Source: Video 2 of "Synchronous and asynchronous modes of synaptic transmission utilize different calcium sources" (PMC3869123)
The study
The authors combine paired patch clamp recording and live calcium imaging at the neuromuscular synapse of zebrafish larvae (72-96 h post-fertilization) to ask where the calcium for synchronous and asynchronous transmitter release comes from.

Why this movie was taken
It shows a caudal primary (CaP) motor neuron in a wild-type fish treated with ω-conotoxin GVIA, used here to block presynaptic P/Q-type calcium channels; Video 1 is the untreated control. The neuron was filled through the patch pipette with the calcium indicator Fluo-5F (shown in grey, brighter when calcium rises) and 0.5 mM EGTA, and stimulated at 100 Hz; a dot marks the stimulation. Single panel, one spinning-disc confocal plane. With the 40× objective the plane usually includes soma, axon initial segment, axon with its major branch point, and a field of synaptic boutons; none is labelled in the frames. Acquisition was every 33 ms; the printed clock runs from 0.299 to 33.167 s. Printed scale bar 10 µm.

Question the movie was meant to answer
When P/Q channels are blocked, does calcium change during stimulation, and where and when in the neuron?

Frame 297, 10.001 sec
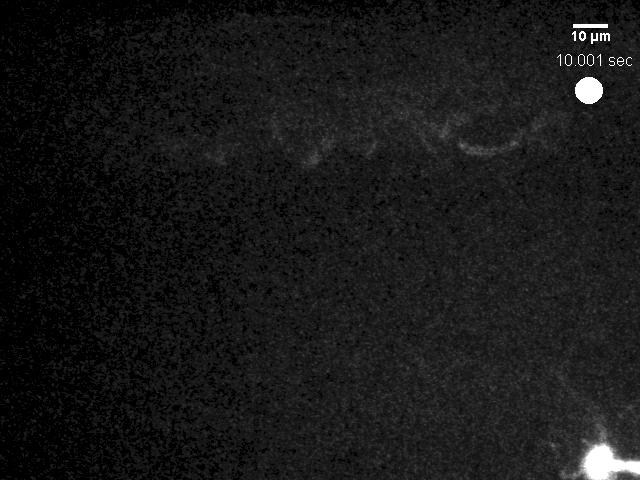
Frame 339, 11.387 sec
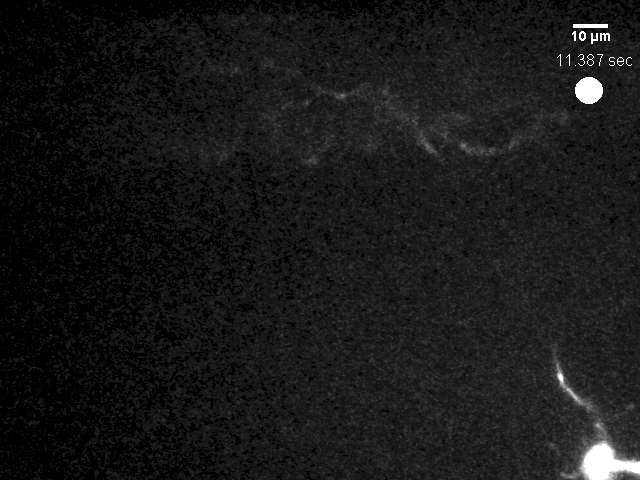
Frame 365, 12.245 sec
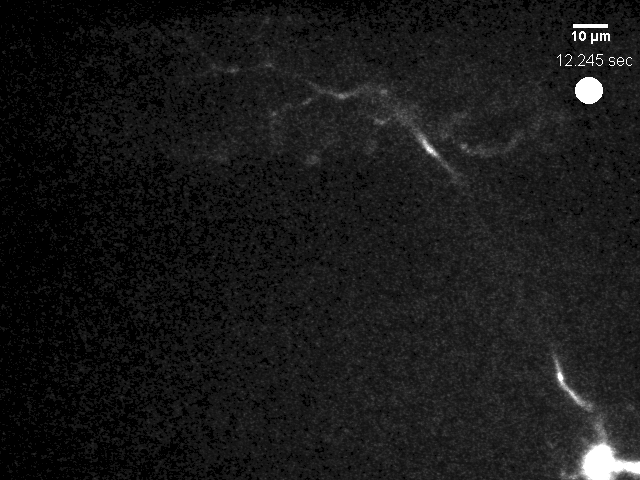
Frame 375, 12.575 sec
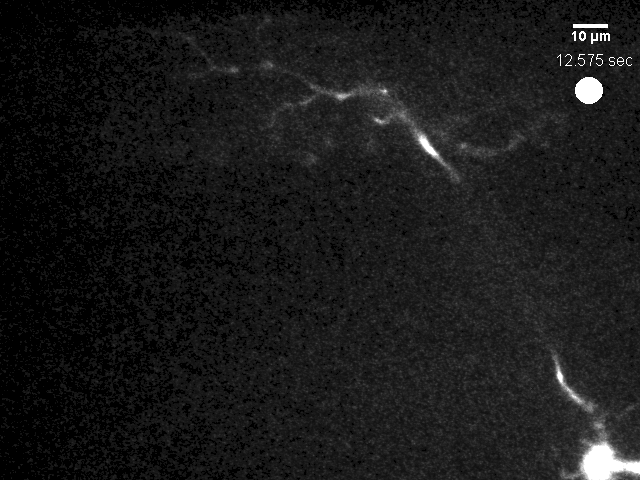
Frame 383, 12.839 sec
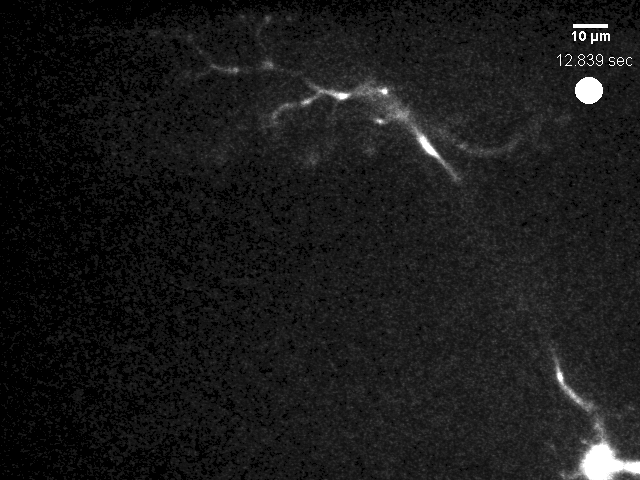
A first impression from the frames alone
Two-phase distal rise: weak front-less creep, then abrupt ignition. Seen: a faint outline of the distal axon and nodes appears together by about 10.7 s and climbs slowly. The core then turns sharply upward after about 11.9 s under the same nominal drive. Inference: a constant drive giving a sudden acceleration suggests a threshold, such as calcium needed to trigger store release or to saturate added EGTA and native buffers. The creep may itself be spared or incompletely blocked channels that prime the relay.

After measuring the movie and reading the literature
Slow calcium creep precedes the fast wave
In one motor neuron with its main nerve-ending calcium channels blocked, calcium starts creeping up along much of the outer axon when stimulation starts, and about two to three seconds later a much faster rise sweeps outward along the same branches.

What cannot be tested here comes first: no movie removes the early rise or changes frequency or EGTA, and there is no second GVIA movie. Everything below about cause is inference from one cell.

In that cell, with P/Q channels blocked, the far branches are not silent until the calcium wave arrives. When the 100 Hz train starts at 10.0 s, thin distal axon and nodes brighten faintly. The creep is individually significant at 9 of 12 sites (8 if one site with an unreliable onset is dropped), and none of 55-75 displaced templates per region is as large. Group onsets are 9.96, 9.92 and 9.89 s for distal arbor, trunk and core, and site onsets show no order with distance, though that test is weak. The outermost tip and two side sites are too dim to count. About two to three seconds later each site turns steeply upward, 10-44 times faster at nine sites, in outward order, near 60 um/s. So the two-phase observation is confirmed.

In the control movie 7 of 8 sites do the opposite, fast then slow; only the off-synaptic axon core accelerates late. With TTX, one of two movies shows a clear creep ahead of the wave.

The interpretation is only partly supported. No common threshold level emerges. Constant influx saturating EGTA gives the general shape but fits worse at 6 of 6 sites. A smooth exponential stays close at 9 of 14 sites, so a single self-accelerating process is not excluded. The killswitch trace cuts both ways: the farthest bouton rises after stimulation stops, which purely local filling should not do, but it shows almost no creep beforehand, which weakens the idea that creep must prime it. Store release is disfavoured by ineffective thapsigargin and IP3-receptor blockers. I favour weak voltage-gated entry plus a travelling regenerative signal; priming is untested.

The result is in print as a trace. Figure 5D plots this recording with the shallow foot; Figures 7B, 8C, 9B and 9F show it in other cells, 9F stretched to about 13 s by 5 mM EGTA. All eleven figures were viewed. The text never names the foot. The nearest other idea, build-up triggering stores in frog terminals, I know only through a review. What remains new is one timing contrast: creep without measurable delay, wave with delay. Stopping stimulation at several times during the creep, while recording each site, would decide whether it matters.

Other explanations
1. Local EGTA/native-buffer saturation under steady influx, lower distally (about 20%). For: one model gives slow-then-steep with influx falling outward, 156 to 102 uM/s; more EGTA lengthens delay (Table 1). Against: worse fit at 6 of 6 sites, though with B and K fixed and a simple pump; post-stimulus distal rise in Fig 8C.
2. Calcium threshold for store release (about 7%). For: abrupt acceleration. Against: thapsigargin, 2-APB and xestospongin without effect; ryanodine and ruthenium red variable; no common level shown.
3. One accelerating positive feedback, no separate creep (about 10%). For: exponential nearly as good at 9 of 14 sites, better at 3. Against: linear early ramp, creep plus logistic better than two segments at core, trunk, branch point, n270 and n222.
4. Drift, stray light, display artefact (<2%). Against: checks, and 0 of 55-75 displaced templates.
5. Electrical spread rather than spikes as driver of the creep: not separable here. Video 3 (TTX) has distal creep from about 31-41 s, before the front at 61-66 s, but with +50 mV soma clamp, Fluo-4 and z-stacks at 1 s; Video 4 shows little.

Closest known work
PMC3869123 (source, opened): nearest. Same recording, same trace shape plotted in Fig 5D. Left as new: only the measurement that the foot is stimulus-locked without distance order while the steep rise is distance-ordered, in one cell.
PMC6379310 (review, opened in passages): reports Narita 1998 and 2000, frog motor terminals, calcium build-up triggering ryanodine-store release; nearest accumulate-then-trigger idea. Differs: store blockers failed in the source paper, and no arbor-wide creep in the passages read. Narita papers not opened.
PMC7685170 (opened in passages): slow presynaptic calcium and EGTA shaping asynchronous release; no wave or two-phase rise in those passages.
PMC4288706 (title and opening only): puff-to-wave model, generic.
Searches in checks returned nothing separating a front-less creep from the wave in a motor axon.

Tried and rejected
Drift, bleaching, background, duplicated frames: do not explain the rise.
Single logistic: rejected at 6 of 6. Single exponential: not rejected at every site.
Common ignition level: not demonstrated.
Creep rate predicting ignition: rho -0.54, p 0.07, against 0.96 for distance.
Earlier statement that a third of distal creep could be background: withdrawn, since templates kept off the arbor give at most 0.42 of 2.87.
Channel fraction of about 4% from control: not trusted across cells.
Unusable fits: AIS2 break before the stimulus, term250 onset 4.84 s and 9.0 s, low270 onset 9.1 s, n270 logistic at 13.9 s. A check failed with a syntax error.

